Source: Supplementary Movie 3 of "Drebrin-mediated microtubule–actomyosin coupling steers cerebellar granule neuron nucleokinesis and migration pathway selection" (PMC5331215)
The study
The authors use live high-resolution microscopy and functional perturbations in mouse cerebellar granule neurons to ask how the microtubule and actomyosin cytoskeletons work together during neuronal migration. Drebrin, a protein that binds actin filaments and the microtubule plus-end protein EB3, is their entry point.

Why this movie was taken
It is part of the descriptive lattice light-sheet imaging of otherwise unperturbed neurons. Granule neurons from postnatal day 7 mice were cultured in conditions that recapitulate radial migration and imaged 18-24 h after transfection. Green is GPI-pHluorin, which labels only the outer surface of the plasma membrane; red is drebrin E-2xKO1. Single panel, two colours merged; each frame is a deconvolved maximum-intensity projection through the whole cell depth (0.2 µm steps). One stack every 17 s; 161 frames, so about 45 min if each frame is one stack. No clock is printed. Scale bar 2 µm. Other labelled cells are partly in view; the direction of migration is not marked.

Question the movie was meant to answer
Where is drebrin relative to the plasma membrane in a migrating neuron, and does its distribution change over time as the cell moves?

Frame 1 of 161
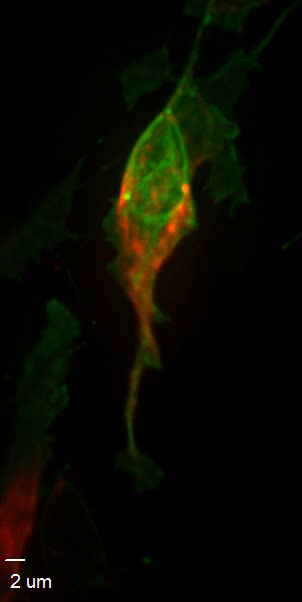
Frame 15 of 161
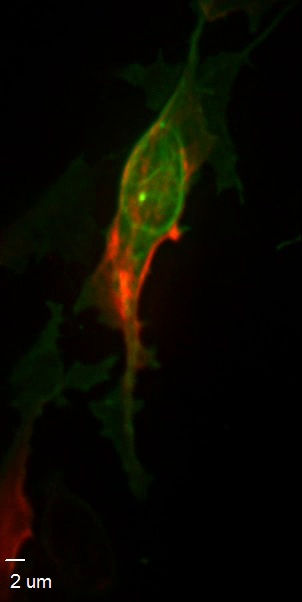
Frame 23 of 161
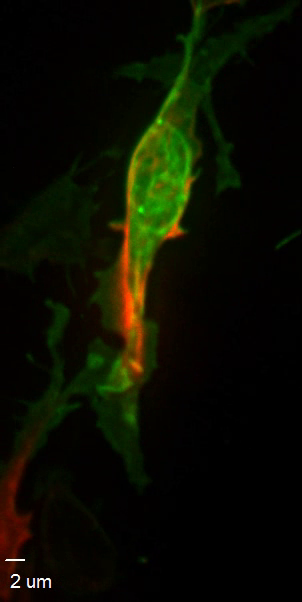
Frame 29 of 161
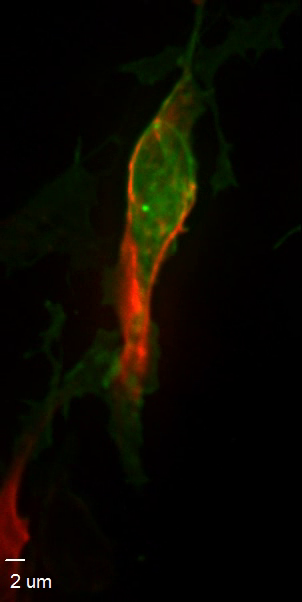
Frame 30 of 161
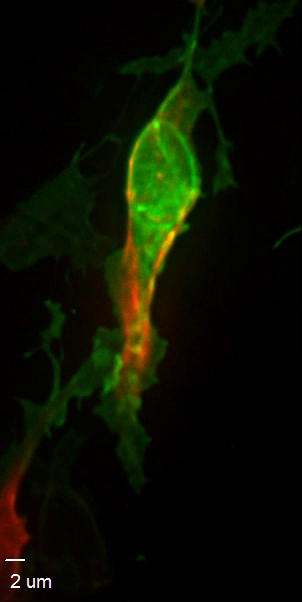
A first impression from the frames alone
Some internal pHluorin contours may be nuclear envelope or ER, and the late line a nuclear groove. Seen: a smooth oval contour, including a front arc at frames 14-19, 101-106 and 118, crosses the cell interior where the side walls continue into the process. At 138-151 its rear is separate from an outer drebrin-lined edge. From about 142-161 a lengthwise line lies over this oval and joins its front arc as a hook. Known: pHluorin is dim in acidic compartments but can fluoresce in the near-neutral ER lumen, which is continuous with the nuclear envelope. Inference: the probe may not report only outer surface here. Part of the oval may be the nuclear boundary, the late line may be an envelope fold, and the rear 'pocket' ordinary cytoplasm between nucleus and cortex. A plasma-membrane fold pressed over the nucleus remains possible.

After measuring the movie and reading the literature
Surface label may also light the nuclear outline
In one migrating neuron, a label described as marking only the cell surface probably also lights membranes inside the cell, including what looks like the edge of the nucleus and, late on, a line that may be a fold in it.

What cannot be settled comes first. Nothing here identifies the nucleus: there are no z-sections, acid quench, lamin or ER marker for this cell. The internal contour also did not appear in either of the two other pHluorin-labelled cells, although one is shown as a thresholded rendering and the other carries a different probe.

What is seen, in one cell: a smooth green oval lies in the cell body. Its front arc crosses the interior in 94 of 161 frames by an automatic test and is unclear in the rest, mostly mid-movie. From frames 138 to 161 the cell edge lies at least 1 µm outside the rear of the oval in all 30 rearmost sectors measured. Drebrin on that edge is visible by eye, but the automatic measurement did not confirm it. A lengthwise green line is present from about frame 142 and exceeds both flanks in all 11 frames profiled. By eye it joins the front arc; the measured run stops 1.5-2.6 µm short of the tip. Thinner lines are already there in frames 1-19.

Is it inside the cell? A vacuole ahead of the oval is darker than its surround in 16 of 16 frames, and in 6 of 16 falls to the brightness of a thin lamella. In a maximum projection, cytoplasm brighter than that points to internal label. In the other 10 frames the vacuole stays above lamella level, so the argument is good, not complete, and it does not tell ER from cytosol.

Drebrin gives mixed evidence. It is low on the front arc, but the rear contour carries as much as the right wall, and red rises with the line in 3 of 11 frames, slightly in 2 more. A surface crease therefore stays open for the line.

ER-trapped pHluorin is known to be bright in neurons, and the authors of that work warned of this error (PMC2794868). I infer internal label at about 0.85, arcs as nuclear envelope at 0.75 and the line as an envelope fold at 0.6. What makes the line is untested. I dropped a link to a bright spot, which is probably more than one object.

The paper shows oval and line in Fig 2a without comment and calls the probe surface-only. Its drebrin-membrane distances come from the process by SR-SIM and are not challenged by this cell. What remains is mainly a caution about reading the green channel of this movie as surface alone.

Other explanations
(a) Plasma membrane: steep soma edge draped over the nucleus for the arcs (~0.2), surface crease for the line (~0.3). For: other GPI-pHluorin images look surface-only; folds label brightly; red rises with the line in 3 of 11 frames and is not low on the rear contour. Against: rear arc lies inside a separate cell edge; internal signal shown by the vacuole.
(b) Another labelled cell's process pressed on the soma, for the line: ~0.05. Against: by eye it lies inside the oval and moves with it.
(c) Projection, deconvolution or display artefact: ~0.03. Against: persists across frames, moves with the cell. Brightness jumps are scaling and do not make contours.
(d) Bleed from drebrin: very unlikely; red is low on the front arc and has no matching peak on the line in 6 of 11 frames.
(e) Cytosolic pHluorin or vesicles in place of ER: could explain the bright cytoplasm and dark vacuole (~0.15), not a sharp contour.

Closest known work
PMC2794868 (passages opened), the nearest: ER-trapped pHluorin is bright in hippocampal neurons, pH in ER ~7.2, and up to half of pHluorin visible in TIRF may be intracellular. This already states the general point. Left as new: only a probable instance with a GPI-anchored probe in a migrating granule neuron, with an apparent nuclear outline and line.
PMC3160366 (passages opened): pH 6 wash and NH4Cl used to confirm SEP-GluA2 is on the surface; that control is missing here.
PMC6335264 (passages opened): laminB1 folds in tau-mutant human neurons, 25-40% vs <10% of controls, reversed by depolymerising microtubules; non-migrating. Nuclear folds in neurons are therefore known.
PMC11310688 (passages opened): granule-cell nuclear migration by kinesin-1 and dynein, nuclear rotation cited; no fold in passages returned.
PMC4289176 (listed in a check, not opened).

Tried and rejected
Vacuole-rim acidification as a pH test: rim/oval ratio 0.80 at frame 60, 0.76 at 64, 0.79 at 69, so no conclusion. First vacuole tracker drifted and was replaced with hand seeds. JAM-C front-ridge test went the wrong way (JAM-C 0.31 vs main 0.22); its axis crosses the cell wall at the bent neck, so it does not discriminate; absence there rests on inspection. Soma interior/process 1.18 here vs 0.34 in JAM-C: background was subtracted only in JAM-C and probe and cell differ, so suggestive at most. Linking the line to a bright spot leaving the nuclear front: dropped, because the spot jumps ~50 px (5.5 µm) between frames 144 and 145 and ~45 px between 159 and 160, and a check shows two spots at 144, so it is probably not one object. Drebrin-lined rear edge by automatic peak: failed (9 of 70 outside, 14 of 70 inside). Line growth: search too unstable.

